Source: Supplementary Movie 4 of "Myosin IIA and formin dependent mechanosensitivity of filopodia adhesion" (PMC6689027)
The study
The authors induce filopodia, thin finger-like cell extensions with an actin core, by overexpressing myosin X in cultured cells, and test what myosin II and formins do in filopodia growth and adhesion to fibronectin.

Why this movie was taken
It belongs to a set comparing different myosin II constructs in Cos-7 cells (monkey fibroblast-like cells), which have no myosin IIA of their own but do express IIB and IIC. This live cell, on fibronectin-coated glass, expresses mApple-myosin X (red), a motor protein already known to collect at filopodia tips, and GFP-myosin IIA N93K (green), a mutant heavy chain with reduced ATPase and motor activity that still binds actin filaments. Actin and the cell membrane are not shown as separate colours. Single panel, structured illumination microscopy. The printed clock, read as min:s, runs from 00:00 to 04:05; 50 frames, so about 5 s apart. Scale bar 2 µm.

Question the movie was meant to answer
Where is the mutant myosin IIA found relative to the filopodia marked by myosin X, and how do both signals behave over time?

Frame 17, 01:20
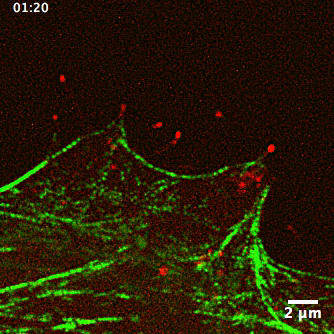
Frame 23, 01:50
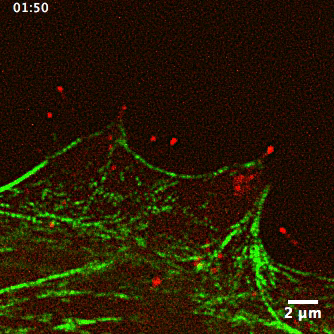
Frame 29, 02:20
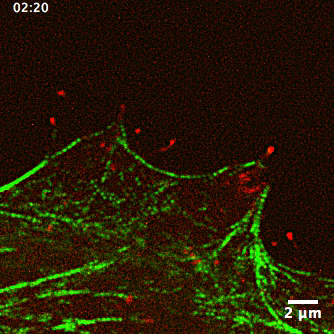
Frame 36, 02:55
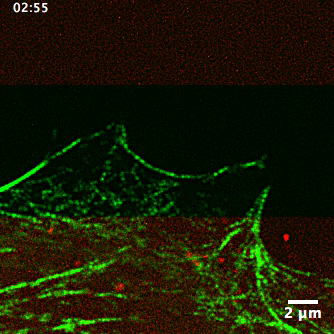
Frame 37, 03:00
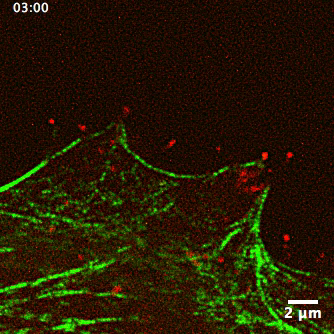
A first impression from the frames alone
A mutant IIA punctum separates from the base, lies at the myosin X tip for about a minute, then returns with the retracting tip. Seen: a discrete IIA punctum lies partway along the shaft at 01:30, overlaps the cellward side of the myosin X cluster from about 02:05 with a dark gap behind it, stays with the tip as it slips back, and merges with the basal IIA by about 03:15. Other equally bright tips show no such overlap, and IIA is still visible there at 02:55 when the myosin X signal drops out. Known: bipolar myosin II is usually described at filopodia bases and myosin X at tips. Inference: residual motor activity may carry a small filament toward the barbed ends, the filament may be held at the tip by its actin-bound state or by a complex with myosin X, or a second filament may have come into focus.

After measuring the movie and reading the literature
Myosin II spot rides one retracting filopodium tip
In one filopodium of one cell, a spot of mutant myosin IIA, a protein usually seen at the filopodium base, lay beside the myosin X tip cluster for about 55 seconds and moved back with the tip; how it got there is not known.

This is one event, in one short filopodium of one cell. The tests that would settle its cause (actin label, z-stack, faster tracking, more N93K movies) cannot be run on these data.

Myosin IIA is usually seen at filopodium bases and myosin X at tips. The source paper reports the mutant N93K at bases only and, for HeLa cells, says myosin II is absent from tips and shafts.

What is seen: in frames 26-31 peak green inside the corner myosin X cluster is 57-66. Forty-two other red tip masks, repeated views of a few filopodia, never exceed 28. With red-predicted green removed, 43-48 remains against a background 99.9th percentile of about 10. In frames 26-30 the shaft behind the spot falls to near background. In frames 31-37 the tip slips back about half a micrometre and the green goes with it, although the gap closes on the way. At 02:55 the red signal is missing in this band and the green remains. Crosstalk, compression and drift therefore do not explain it.

What went against the first reader: the outward trip is not established. Shaft spots at 8.5 px (frame 19), 12.5-13.5 px (frames 21-22) and 17 px (frame 26) look like travel, but tip green is already above control masks from about frame 11 and the signal is weak in frames 23-25. Nor is the tip wholly unique: small red spots near the IIA-rich upper-left corner also carry green, and were not followed up.

My reading, which is inference, is a small N93K assembly on the actin core, carried back with the tip. The fastest step, about 35 nm/s, resembles the 37 nm/s flow in the paper's HeLa filopodia. Gradual accumulation, walking from the base, or a focus change could each explain its arrival. Walking is possible, since purified IIA filaments walk in viscous medium and a preprint abstract finds little motor defect in N93K. Binding to myosin X is untested.

No clear repeat was found in five other movies, of which three gave usable scans and none carries N93K; one moving particle in Movie 8 is unresolved. Figs 1 and 2 show bases only, and Fig. 1h is an early frame of this cell.

The nearest opened paper saw myosin II spread toward the tips of lateral filopodia as they became actin arcs; a SIM map of myosin X filopodia did not detect MYH9 there. What is left as new is one IIA spot inside a myosin X tip cluster that goes back with the tip.

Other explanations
1. Residual motor walking to barbed ends, about 0.25. For: shaft peaks at 8.5, 12.5-13.5 and 17 px (about 16 nm/s net); purified NM2-A filaments are processive in methylcellulose and mostly reach filament ends or stick at junctions; a preprint abstract reports almost no motor defect of N93K in vitro. Against: tip green is raised from frame 11-17, before the shaft spots arrive; frames 23-25 weak; one event.
2. Towed by, or bound to, myosin X, about 0.1. For: overlap and co-retraction. Against: the 42 control masks carry no excess green. Binding untested.
3. Accumulation or assembly at the tip, about 0.4. For: gradual rise from frame 11 to 26. Against: separate shaft spots in frames 19-22.
4. Focus change explaining the sudden brightening, about 0.25; a non-filopodial structure above or below the tip, about 0.15 (separate question). For: the filopodium swings in frames 5-11; no z data. Against: the spot follows the tip back.
5. Crosstalk, chroma compression, drift: below 0.03 for frames 26-37. Box-like green outlines round red tips are compression and may feed the weak early tip signal.
6. Hot pixel: excluded because the spot moves.

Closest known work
Nearest: PMC2910478 (opened). In B16F1 cells myosin II-GFP joins the base of lateral filopodia, then 'spread toward the tips' as they become actin arcs. Same: base-to-tip spread of myosin II along filopodial bundles. Left as new: a discrete IIA spot within a myosin X tip cluster of a free filopodium, going back with the tip.
PMC6345628 (opened): SIM map of myosin X filopodia; MYH9 and MYH10 not detected in filopodia. Same kind of filopodia, opposite result.
PMC5829915 (opened): purified NM2-A filaments walk in methylcellulose and mostly reach filament ends or stick at junctions; no filopodia, no N93K.
PMC12139846 (opened; abstract): N93K motor defect almost non-significant in vitro; no filopodial tip result in the passages read.
PMC6689027 (source, opened): bases only.
PMC11527427 (abstract only): myosin X at tips.

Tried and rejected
Rejected: crosstalk and chroma artefact for frames 26-37 (frame 36; green-on-red calibration from other filopodia); drift; hot pixel. Not upheld: one object tracked from base to tip, because tip green is raised before the shaft spots arrive and frames 23-25 are weak. Not used: frame 40 (59.7), where the tip abuts the bright edge. Not followed up: small red spots with green at the upper-left corner, the Movie 8 particle, the truncated Movie 5 scan. Searches matched titles and abstracts only.

